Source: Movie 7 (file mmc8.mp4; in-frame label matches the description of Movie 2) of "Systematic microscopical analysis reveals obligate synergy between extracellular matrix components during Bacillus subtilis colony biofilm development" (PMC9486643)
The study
The authors use time-lapse confocal imaging to follow colony biofilms of strain NCIB 3610 and mutants lacking extracellular matrix genes, from deposition of founding cells on agar onwards.

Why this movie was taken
It belongs to the set covering the first hours after deposition. The strain lacks tapA, which encodes a secreted protein that may anchor TasA fibres to the cell. A 1 µl spot was dried on MSgg agar and kept at 30 °C; drying leaves a dense 'coffee ring' of cells. About 20% of the founding cells make GFP constitutively (shown in grey); the other 80% are unlabelled and dark, giving contrast. Single panel, maximum intensity projection of z-stacks, 10x objective, one stack every 10 min. The printed clock gives approximate time since deposition, 0h:30m to 10h:20m. Scale bar 100 µm.

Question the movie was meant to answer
How do tapA mutant cells grow and arrange themselves on the agar during the first 10 hours?

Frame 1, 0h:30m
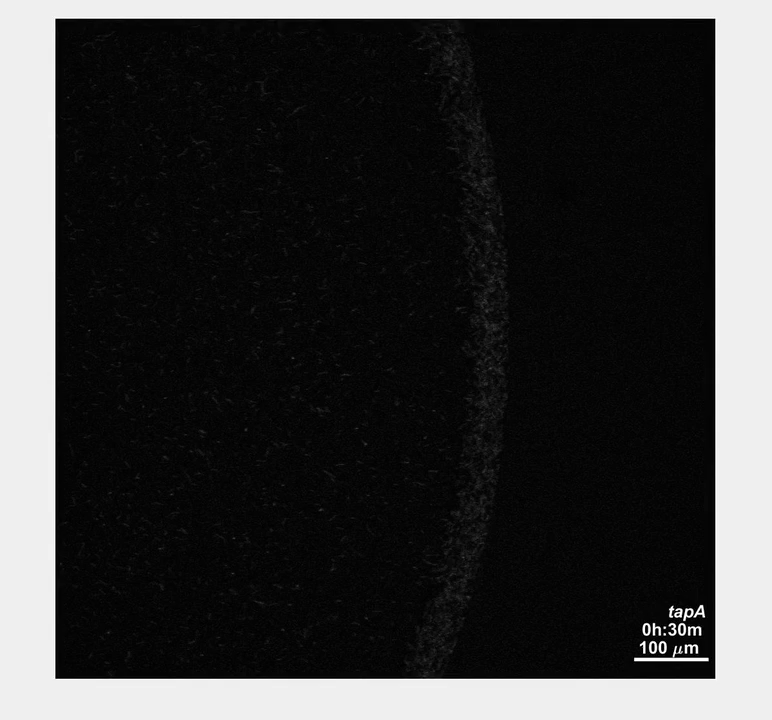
These founding cells have just been stranded on the agar by the drying drop, and colony building has barely begun. *B. subtilis* NCIB 3610 normally turns such a deposit into a biofilm. From other work, some cells give up swimming and, as SinR repression is relieved, stay joined after division as chains while secreting exopolysaccharide and TasA fibres, with BslA coating the surface. This strain lacks TapA, which may anchor TasA fibres to the cell, so the movie asks how far growth, chaining and packing proceed without it.

At 0h:30m evaporation, rather than growth, probably explains the pattern: outward flow has packed cells into a coffee ring roughly 50 µm wide at the former drop edge, while the interior holds scattered short rods or filaments, some long enough to be small chains, with no obvious common orientation. The agar outside the ring appears uncolonised. Only about a fifth of the founders make GFP, so the dark gaps, especially within the ring, probably hold unlabelled siblings, and true density is higher than it looks. The weak signal fits a thin deposit with little cell mass. One frame cannot show whether cells are moving or dividing, and nothing here yet reveals a tapA defect.

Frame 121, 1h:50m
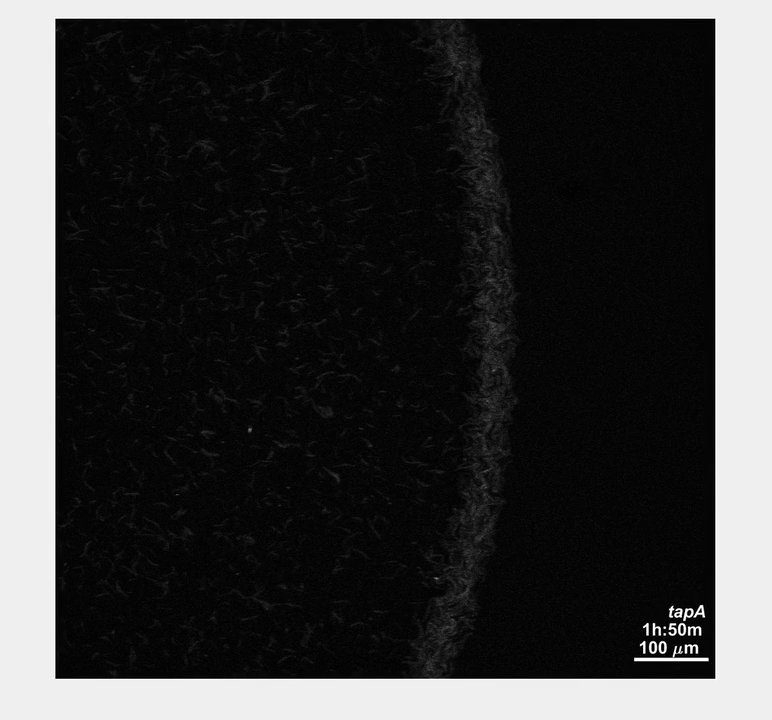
The stranded founders have started growing, and their daughters appear to stay joined. In the interior, short rods have become longer, often curved filaments, some thickened into small side-by-side bundles; septa are unresolved, so chains are more likely than single elongated cells but not proven. Many remain near their original sites, so growth rather than swimming seems to be rearranging the deposit. The lengthening is gradual from about 1h onward, with no obvious long lag.

In the coffee ring, the granular packing has turned into wavy, folded strands. Each filament elongates along its length but is hemmed in by neighbours, including unlabelled ones, and held by adhesion to the agar, so it probably buckles under compression. The stronger GFP signal fits added cell mass. The ring's outer margin has become ragged but advanced only a few micrometres once slight field drift is allowed for. Losing tapA therefore does not prevent early growth or filament formation, though without wild type here a subtler defect cannot be judged.

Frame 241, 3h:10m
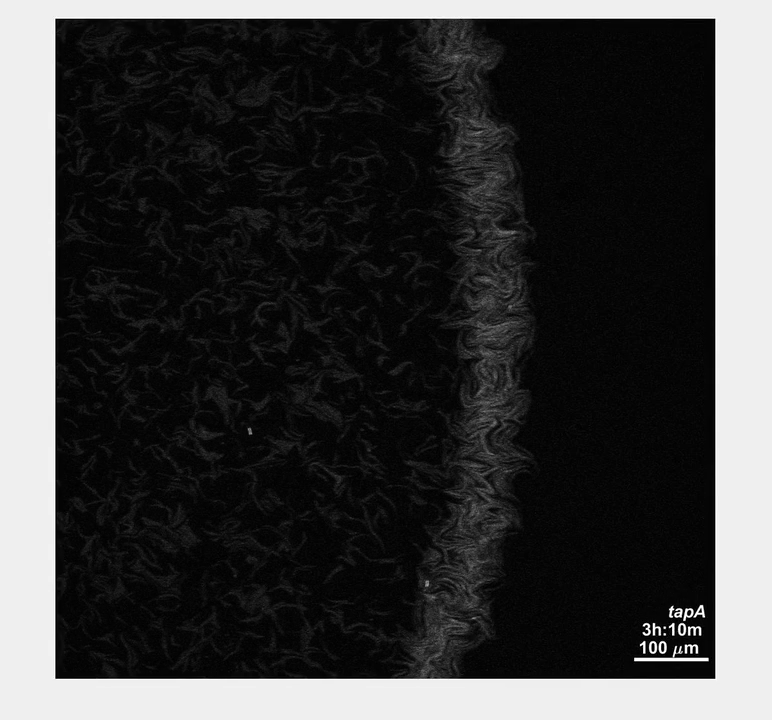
Growth is now driving the rearrangement: chains keep lengthening and folding back on themselves, so lone filaments become side-by-side bundles. In the coffee ring, fine crinkles have enlarged into broad, sharp folds and whorls of parallel strands, many running across the band. This strengthens the buckling interpretation, since strands growing along their whole length while confined by neighbours should fold repeatedly. Labelled strands stay together, so descendants of a founder probably remain near one another instead of mixing.

The ring widens steadily from roughly 65 to 110 µm, gaining about 20 µm on each side. Its outer edge moves as a continuous front with protruding bends and tips, and no detached cells appear ahead, which favours pushing by growth over swimming. Interior chains also bundle into small microcolonies around their founders, still separated by dark space that may hold unlabelled kin. Chaining and bundling thus proceed without TapA, perhaps because reduced autolysin activity keeps daughters linked without needing TasA fibres.

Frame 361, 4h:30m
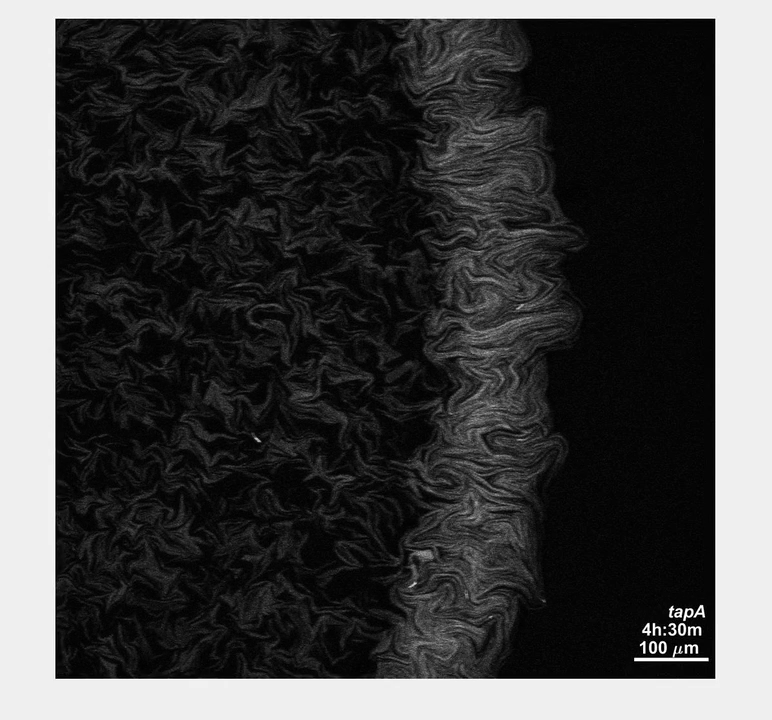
The mutant colony is spreading faster, apparently because chains elongate throughout the coffee ring, not just at its margin. The ring widens from about 105 µm to roughly 160-200 µm, again a 1.5- to 1.9-fold gain in 80 minutes, as expected if growth across the band pushes both edges apart. This is only a rough growth measure, since any upward stacking is hidden in the projection.

The outer front has become uneven. Where bundles lie across the band, folded loops steadily push out as rounded lobes, advancing up to about 70 µm, against roughly 30 µm in neighbouring stretches. Strands curve continuously around the lobe tips, so chains probably remain linked as hairpins while buckling releases compression toward free agar. Labelled and dark strands stay interleaved but unmixed, supporting limited lineage mixing.

Interior microcolonies have lengthened, folded sharply and begun meeting their neighbours in a mesh, while the ring's inner edge closes on them. So far, folding and outward expansion continue without TapA.

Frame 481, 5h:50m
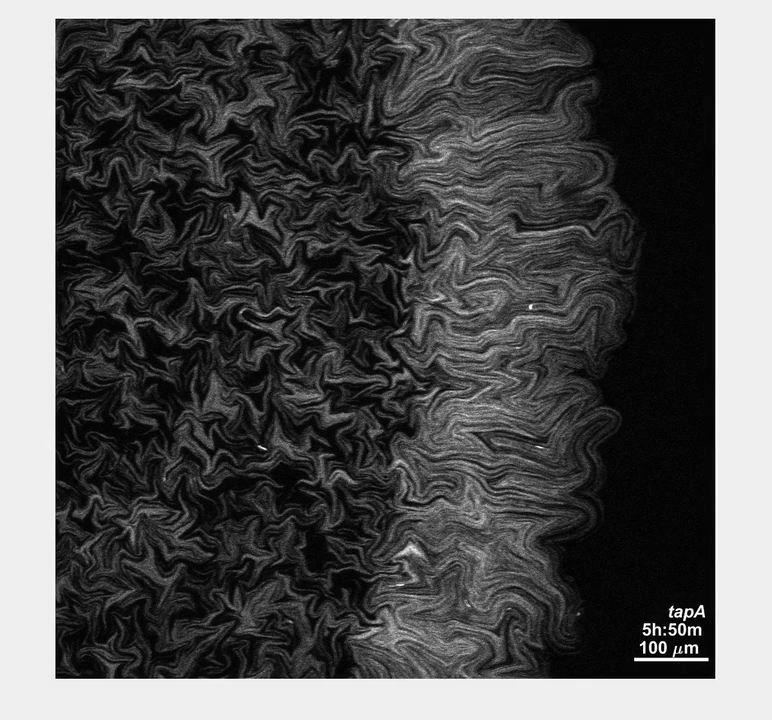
The coffee ring is now expanding mainly toward open agar, as chains lengthen and slide into line across the band. The outer front advances steadily, by about 70 to 95 µm in most places, while the inner edge gains only about 15 to 40 µm, probably because the interior microcolonies resist it. A few compact bright spots act as passive tracers: one near the inner edge moves inward and one at the front moves outward, supporting growth across the whole ring.

Buckling reshapes the front. Separate lobes merge into one broad bulge, while a neighbouring hairpin lengthens and curls at its tip, with strands still continuous around it. One stretch advances only about 30 µm, perhaps because its growth goes into sideways folds or hidden stacking.

Interior microcolonies have become a sharply folded, nearly continuous mesh, with gaps that may hold unlabelled kin. Chain cohesion still appears to survive without TapA.

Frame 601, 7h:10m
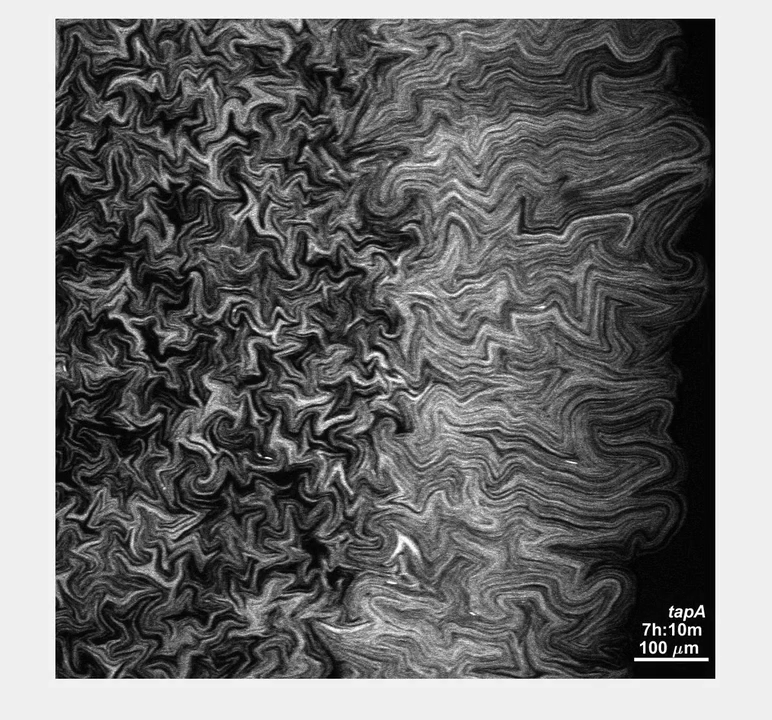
The mutant colony is still growing across the coffee ring, but its spread is now weighted toward the outer part. In one row the inner edge creeps roughly 15-25 µm inward, a bright chain inside the ring is carried about 40 µm outward, and the front beyond it gains about 105 µm. The ring thus stretches roughly 1.3-fold between inner edge and chain, against about 1.7-fold between chain and front, so growth is not confined to the rim, yet chains nearer open agar turn more of it into expansion. The bright chain itself lengthens, from about 11 to 15 µm, so it is a growing lineage and not an inert marker.

The front advances steadily, mostly by about 80-130 µm, but the ring widens only about 1.3- to 1.5-fold, somewhat less than before. GFP also brightens, so some growth may now go into stacking; slower division is possible, and the projection hides height.

Compression stays partly unrelieved: mid-ring waves sharpen into tight zigzags, while near free agar hairpins lengthen and one folded stretch swells into a rounded lobe. Interior bundles thicken, narrowing their gaps with little net displacement. Strands still look continuous around bends, so no loss of chain cohesion is evident without TapA.

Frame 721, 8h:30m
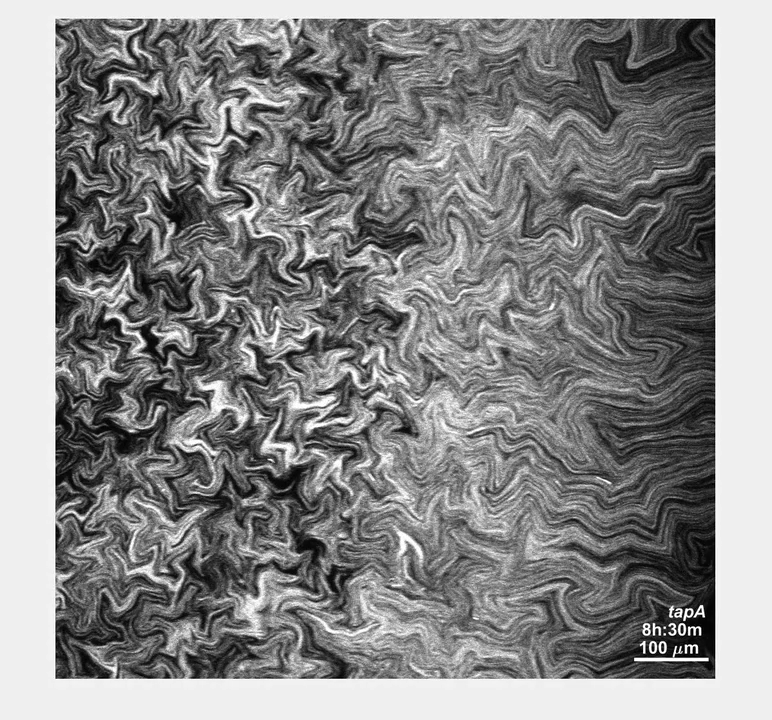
Growth in the mutant interior is probably turning upward. The microcolonies are packed against one another and their folds hardly move, yet their GFP rises by about two-thirds, against roughly a fifth in the inner ring, as expected if new cells stack over a pinned base layer. Higher GFP per cell could contribute, and the projection keeps only the brightest plane, so height is not measured.

The inner ring is now nearly pinned as well, and in-plane spread is left to the outer ring. Bundles near the inner edge move only a few micrometres, the bright chain farther out is carried about 45 µm outward and somewhat sideways, and by 8h:30m the front has left the field, after advancing over 100 µm where it lagged most. Adhesion and crowding probably hold the inner ring back, while outer chains can still push toward open agar. The bright chain also lengthens, from about 15 to 25 µm, so chains keep elongating as they travel. At the front, neighbouring lobes meet and close the wedges of bare agar between them, turning separate lobes into one sheet.

Mid-ring strands fold into finer, blurrier zigzags, consistent with overlapping layers. Outer bundles remain long and continuous around sharp bends, and labelled and dark strands stay distinct, so cohesion without TapA still appears intact.

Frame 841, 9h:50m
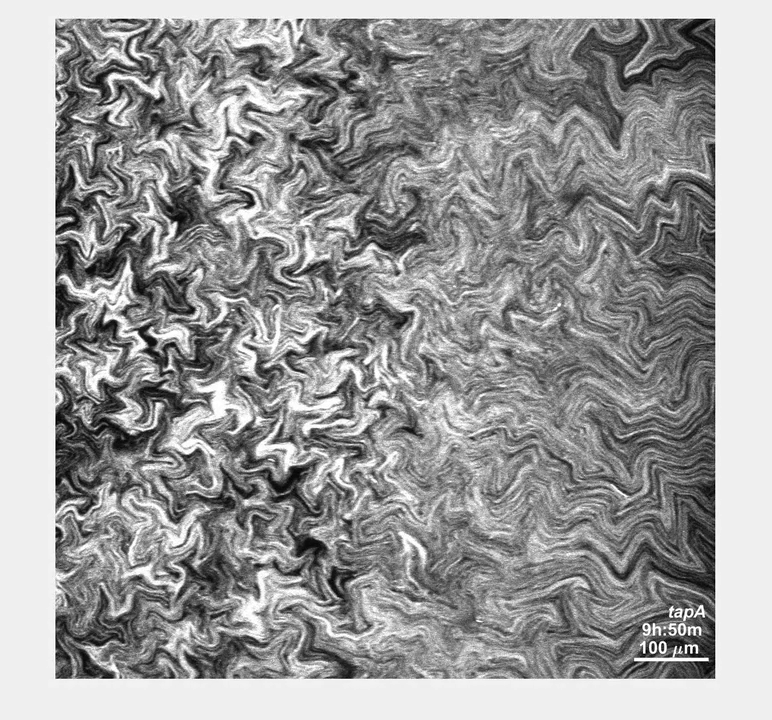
The mutant's growth is now going more into folding than into spreading, even in the outer ring. Outer bundles that ran long and fairly straight toward open agar bend progressively into waves and sharp chevrons, as expected if chains keep elongating while their outward escape slows. The bright chain there shows both sides of this: it lengthens by roughly half, yet drifts only about 20 µm outward, against about 45 µm in the previous interval. The outer chains therefore seem less free to push outward than at 8h:30m, perhaps because a widening belt of growing neighbours now lies ahead of them, though the front itself is out of view.

GFP rises most in the outer ring and by about 30% in the interior, but nearly levels off in the inner ring. Thickening that moves outward after buckling would fit the first rise. The levelling need not mean growth has stopped, because the projection keeps only the brightest plane and buried or overlying layers may add little signal. Mid-ring strands blur further, as overlapping layers would, while the inner ring and interior folds stay almost in place. Bundles still turn sharp corners without visible breaks and unlabelled strands remain distinct, so chain cohesion still appears to persist without TapA.

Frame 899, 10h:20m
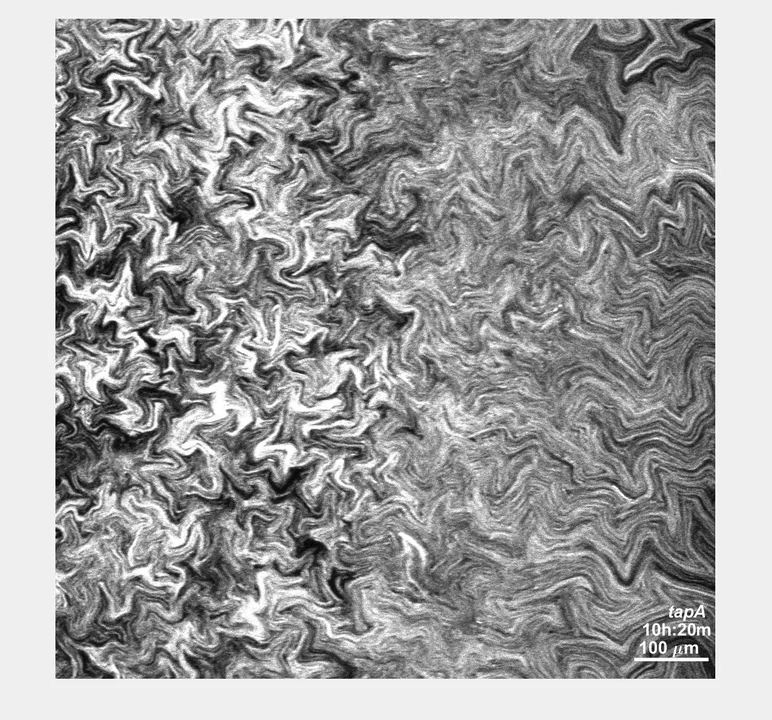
The mutant's outer ring is still buckling, but more slowly, and the interior is now essentially locked in place. Over these 30 minutes chevron tips on the outer side deepen by roughly 5-7 µm sideways, along the ring, while shifting up to about 8 µm outward. The bright chain there lengthens slightly more, so chains probably keep elongating and, with neighbours ahead, take up part of the added length as folds. Interior bundles and the inner ring keep the same bends. GFP still rises, by about 15% in the outer ring and 4-5% in the interior, but is flat in the inner ring, so continued thickening is plausible outside and only a guess farther in.

Over these 10 hours, the tapA mutant has gone from scattered founders and a coffee ring to a continuous sheet of folded bundles, with labelled and dark lineages still unmixed. Without TapA, early growth, bundling and buckling therefore proceed. The study's wild-type movie follows much the same course, with a ring about 210 µm wide at 5h:50m in both, so no gross early defect is apparent. With one movie per strain and single septa and breaks unresolved, subtler cohesion defects, or effects appearing only later in biofilm development, cannot be excluded.

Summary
Growth of linked cells, confined by neighbours and held on agar, builds this colony. At 0h:30m drying has left a coffee ring about 50 µm wide and scattered interior founders. By 1h:50m the founders have become filaments, probably chains of unseparated daughters. By 3h:10m ring filaments crowd into buckled whorls, while interior filaments bundle near their founding sites. From 4h:30m to 7h:10m growth across the ring pushes the front outward as lobes and hairpins, with no detached cells visible ahead; by 7h:10m the outer part of the ring stretches more than the inner. Interior microcolonies meet in a folded mesh by 5h:50m and probably resist inward spread. By 8h:30m neighbouring lobes have merged, the front has left the field, inner regions are nearly pinned, and rising GFP suggests stacking, although the projection keeps only the brightest plane. By 9h:50m to 10h:20m the outer bundles, formerly fairly straight, fold into chevrons as their outward drift slows, although a bright chain among them keeps lengthening. Labelled and dark lineages stay adjacent but distinct throughout, so cells mix little.

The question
The labelled tapA cells grow without an obvious long lag, form filaments and align into bundles (0h:30m to 3h:10m). The dense ring expands as a coherent, buckling front (3h:10m to 7h:10m), while sparse founders make microcolonies that merge in place (5h:50m to 8h:30m). The end state is a nearly continuous sheet of folded, lineage-sorted bundles (10h:20m). The movie answers the descriptive question clearly in the plane, but only partly overall: height, septa and matrix are unseen, and the front is lost by 8h:30m. The study's wild-type movie looks much alike: its ring widens from about 45 to 140 µm by 4h:30m and 210 µm by 5h:50m, against about 130 and 215 µm here. TapA therefore seems dispensable for early spreading, although one movie per strain cannot exclude modest differences. This fits other work on colony-edge bundles, where exopolysaccharide is essential and TasA only tunes folding (PMC4403855). The caption's bslA listing leaves some doubt about strain identity, but other files in the set also carry captions that do not match their printed labels, so the label is probably right.

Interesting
1. Founder density may set lineage grain. At 10h:20m the sparse interior has labelled and dark patches about 1.6 times coarser than the ring's strands. Sparse founders could monopolise local space, affecting how secreted matrix is shared; in mature colonies, low founder density is known to segregate strains (PMC9122948). The pattern is clear, the cause moderately likely; vary founder density and measure patch width.

2. The interior catches up with the ring in brightness. The ring is brighter on average until about 9h:50m, and the two are equal by 10h:20m, but the brightest interior bundles outshine the ring's from about 8h:30m. Wild type shows the same catch-up, earlier, with more labelled interior founders. Taller stacks, more GFP per cell, or less overlap with dark kin could explain this. The trend is clear, its cause uncertain; compare z-resolved thickness using a dye for all cells and measure GFP per cell.

3. Outer bundles buckle later than inner ones, with regular chevrons deepening between 8h:30m and 10h:20m. One bright chain there lengthens by roughly half from 8h:30m to 9h:50m, while its outward drift falls from about 45 to 20 µm per 80 minutes. Blocked escape, more than halted elongation, therefore probably drives the folding, and compression may travel outward as the colony widens and friction accumulates. Friction with agar is known to make B. subtilis chains buckle locally (PMC6533293). I am fairly sure of the sequence, less of the mechanism; vary agar stiffness or surface wetness, image a wider field, and cut the front to see whether the folds relax.

